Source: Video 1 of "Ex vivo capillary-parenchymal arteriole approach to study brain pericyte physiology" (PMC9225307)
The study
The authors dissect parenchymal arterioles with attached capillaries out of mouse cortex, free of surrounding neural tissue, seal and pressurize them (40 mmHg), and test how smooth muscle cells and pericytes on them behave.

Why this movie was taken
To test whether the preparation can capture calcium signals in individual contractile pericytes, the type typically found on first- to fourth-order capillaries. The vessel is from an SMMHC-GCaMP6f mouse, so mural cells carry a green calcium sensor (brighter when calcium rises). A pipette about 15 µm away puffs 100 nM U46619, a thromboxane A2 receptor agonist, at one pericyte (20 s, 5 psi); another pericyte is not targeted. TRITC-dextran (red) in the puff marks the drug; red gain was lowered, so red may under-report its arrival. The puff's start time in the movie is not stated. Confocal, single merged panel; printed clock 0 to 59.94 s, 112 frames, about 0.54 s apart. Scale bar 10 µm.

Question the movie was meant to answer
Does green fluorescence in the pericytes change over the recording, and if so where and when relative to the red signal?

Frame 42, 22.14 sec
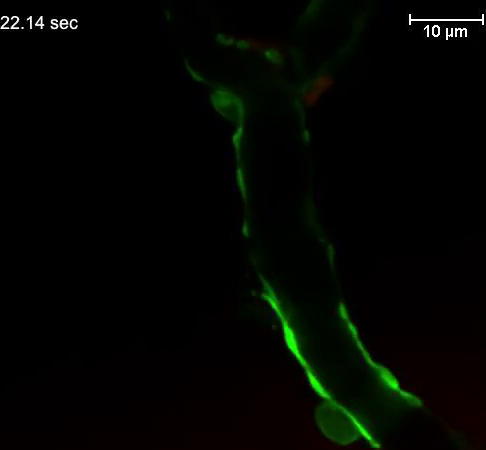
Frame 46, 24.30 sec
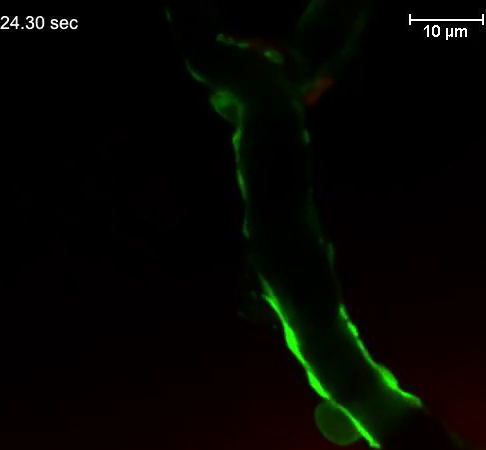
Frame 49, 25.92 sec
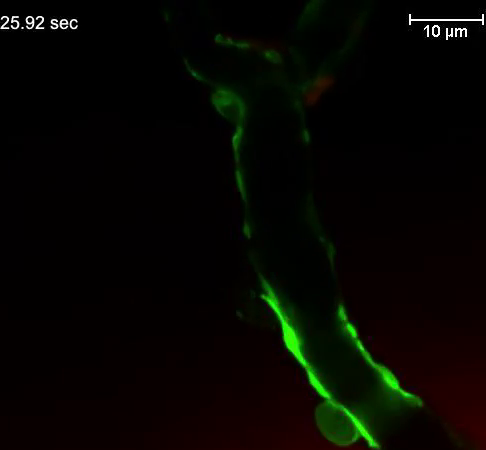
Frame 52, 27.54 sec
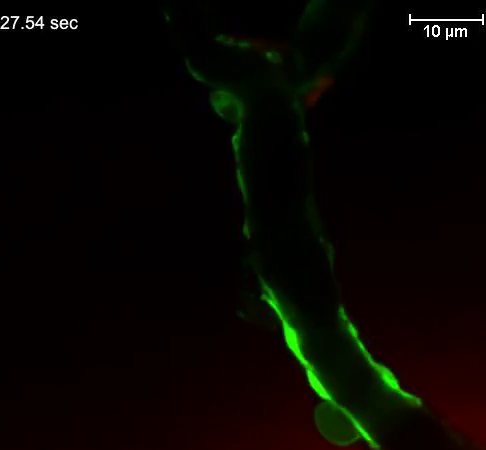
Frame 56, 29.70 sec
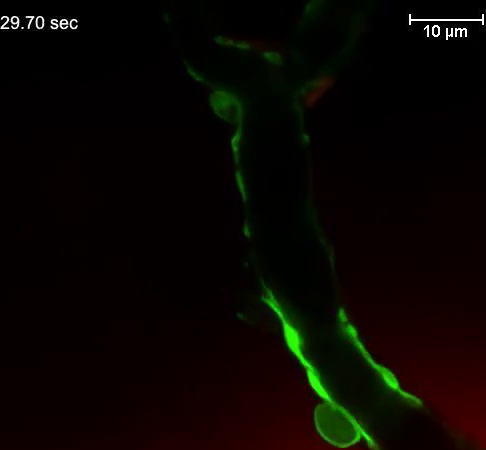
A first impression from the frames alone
The pericyte cell body fires a train of transients about every 4 s while its adjoining process holds a plateau. In the notes' measurements, the body rises modestly at 21.6 s, about doubles at 24.8, 29.2 and 32.9 s, flashes again at 37.3 s and has a small peak at 41.6 s. The intervals are 3.2, 4.4, 3.7, 4.4 and 4.3 s, which looks like a slow oscillation and not scattered flashes. It begins only once the processes have risen and ends as the haze fades. The adjoining process often hardly changes when the body fires (29.2 s), and the body returns close to rest between some events while the process stays near twice rest. If real, one agonist drives two regimes in one cell: a plateau in the processes, where contractile tone is likely set, and oscillation in the body, which could carry a separate signal, for example to the nucleus. Gq receptors commonly drive store-based calcium oscillations in other cells; that source is an inference here. Six events in one cell give weak evidence of rhythm, and display saturation may hide process fluctuations.

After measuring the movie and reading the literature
Pericyte body and process both flash under drug
While a constrictor drug was puffed on, one pericyte's cell body brightened in seven steps, but the process beside it also rose and fell, only partly in time with the body, so the steady-process contrast and the four-second rhythm are not established.

Three tests fell short and come first. The four-second rhythm depends on a choice made after seeing the data. Coincidence between body and neighbouring process does not clearly beat chance. No second recording exists: the companion video contains this same clip.

What is seen, in one cell, is a real train. The body is dim enough never to saturate. It is flat until the drug arrives, then steps up in single frames seven times between 21.6 and 41.0 s, its rim peaking at 1.6 to 3.3 times rest. The steps do not follow body position or area. In the three clean large events the interior rises in the same frame. The pair at 37.3 and 38.3 s is weaker: the vessel is pinching, the image blurs, and the interior falls as the rim rises. Counted as one event, the intervals are more even than chance (p 0.001-0.01); counted as two, they are not (p 0.11 or more with a dead time of at least a second). The rim comes back close to rest only after the first two events.

The claimed plateau fails where it can be measured. The process stretch against the body does not saturate, yet it dips to 1.32 times rest or lower in four of five intervals and makes nine steps of its own. At 29.16 s, where the reader saw little change, its lumen-side half rose 28%. Spill of light from the body does not explain this: removing up to 70% of the body signal leaves the fluctuation unchanged. A plateau farther along is not excluded, because that stretch is saturated and jittery.

How tightly body and process are linked stays open. Their correlation is 0.66, above every time-shifted control, but falls to 0.41 under the harshest spill correction. Four of seven body events share a frame with a process step (p 0.07), and an upstream patch manages three of seven. The process also steps at 25.9 and 30.2 s with no body rise. Correlation falls with distance, partly through saturation. The plainest account is local transients on a raised mean. Store release and a message to the nucleus are untested.

The paper already plots a jagged body-junction trace and a sharply swinging process trace from this cell (Fig. 5a,c) and reports more events in soma and processes. Glück and colleagues had described separate soma and process signals in ensheathing pericytes, raised by U46619. Only this cell's event times are new. Full-rate raw data from the authors' other preparations would settle the rhythm.

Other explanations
Oscillating body with plateau process (about 0.1). For: the far process stays 1.25-1.8 times rest and barely follows body events. Against: the adjoining process dips to 1.32 times rest or lower in 4 of 5 intervals and steps 9 times; the far patch is the saturated one.
True ~4 s body oscillator (about 0.2; can overlap with the best explanation). For: counting 37.26 and 38.34 s as one gives 6 events, CV 0.12, p 0.001-0.01 with dead times 1.08-2.16 s; rim autocorrelation 0.29 at 4.3 s. Against: all 7 give p 0.11, 0.35 and 0.82; merging was chosen after seeing the data; 5-6 intervals from one cell.
Body as slow copy of process (about 0.15). For: low-passing the mid process (tau 1-2 s) raises raw r from 0.68 to 0.80. Against: the near process needs no filter, and 25.92 and 30.24 s process steps leave no body rise.
Independent body and process events that coincide by chance on a shared drug-driven mean (about 0.3; overlaps with the best explanation). For: p 0.07 and 0.52. Against: r 0.66 exceeds all circular shifts, before spill correction.
Motion or focus: about 0.03 for the train, about 0.4 for the 37-38 s pair. Display or codec flicker: about 0.02; resting rim SD is about 1 grey level.

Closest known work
PMC8294852 (opened; Glück, eLife 2021), the nearest: U46619 raises signal frequency in ensheathing pericyte (EP) somata and processes in slices (4 mice, 11 cells); basal in vivo EP somata give 8-9 signals/min of about 3 s and processes 20-22/min; soma/process subdomain activity is called characteristic of EPs. Same: separate soma and process transients lasting seconds. Differs: GCaMP6s, bath drug, no isolated vessel. Left as new: only the event times in this one cell under a local puff.
PMC10164186 (opened): U46619 and ET-1 raise transient frequency in mid-capillary pericytes in calcium-free solution; IP3R, RyR, Orai involved. Different pericyte type.
PMC13345136 (opened; 2026 retina preprint): U46619 raises slow and fast events; Gq contraction stays local to a projection. No body rhythm in passages read.
PMC9057602 and PMC1950097 (abstracts only): TMEM16A amplification; nuclear calcium entry in neurons.

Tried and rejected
Motion, area, codec and saturation as the cause of the train. Plateau in the adjoining process. My first claim that the process mostly flashes with the body: withdrawn after the coincidence count (4 of 7, p 0.07) and spill test. My first statement that SD002 has no calcium clip: wrong, it repeats this recording. Random-interval test: depends on one merge. Low-pass copy: helps only farther segments. Rim/interior ratio (0.9 at rest, 1.3-1.5 later): not read as biology, since focus and outline also change.

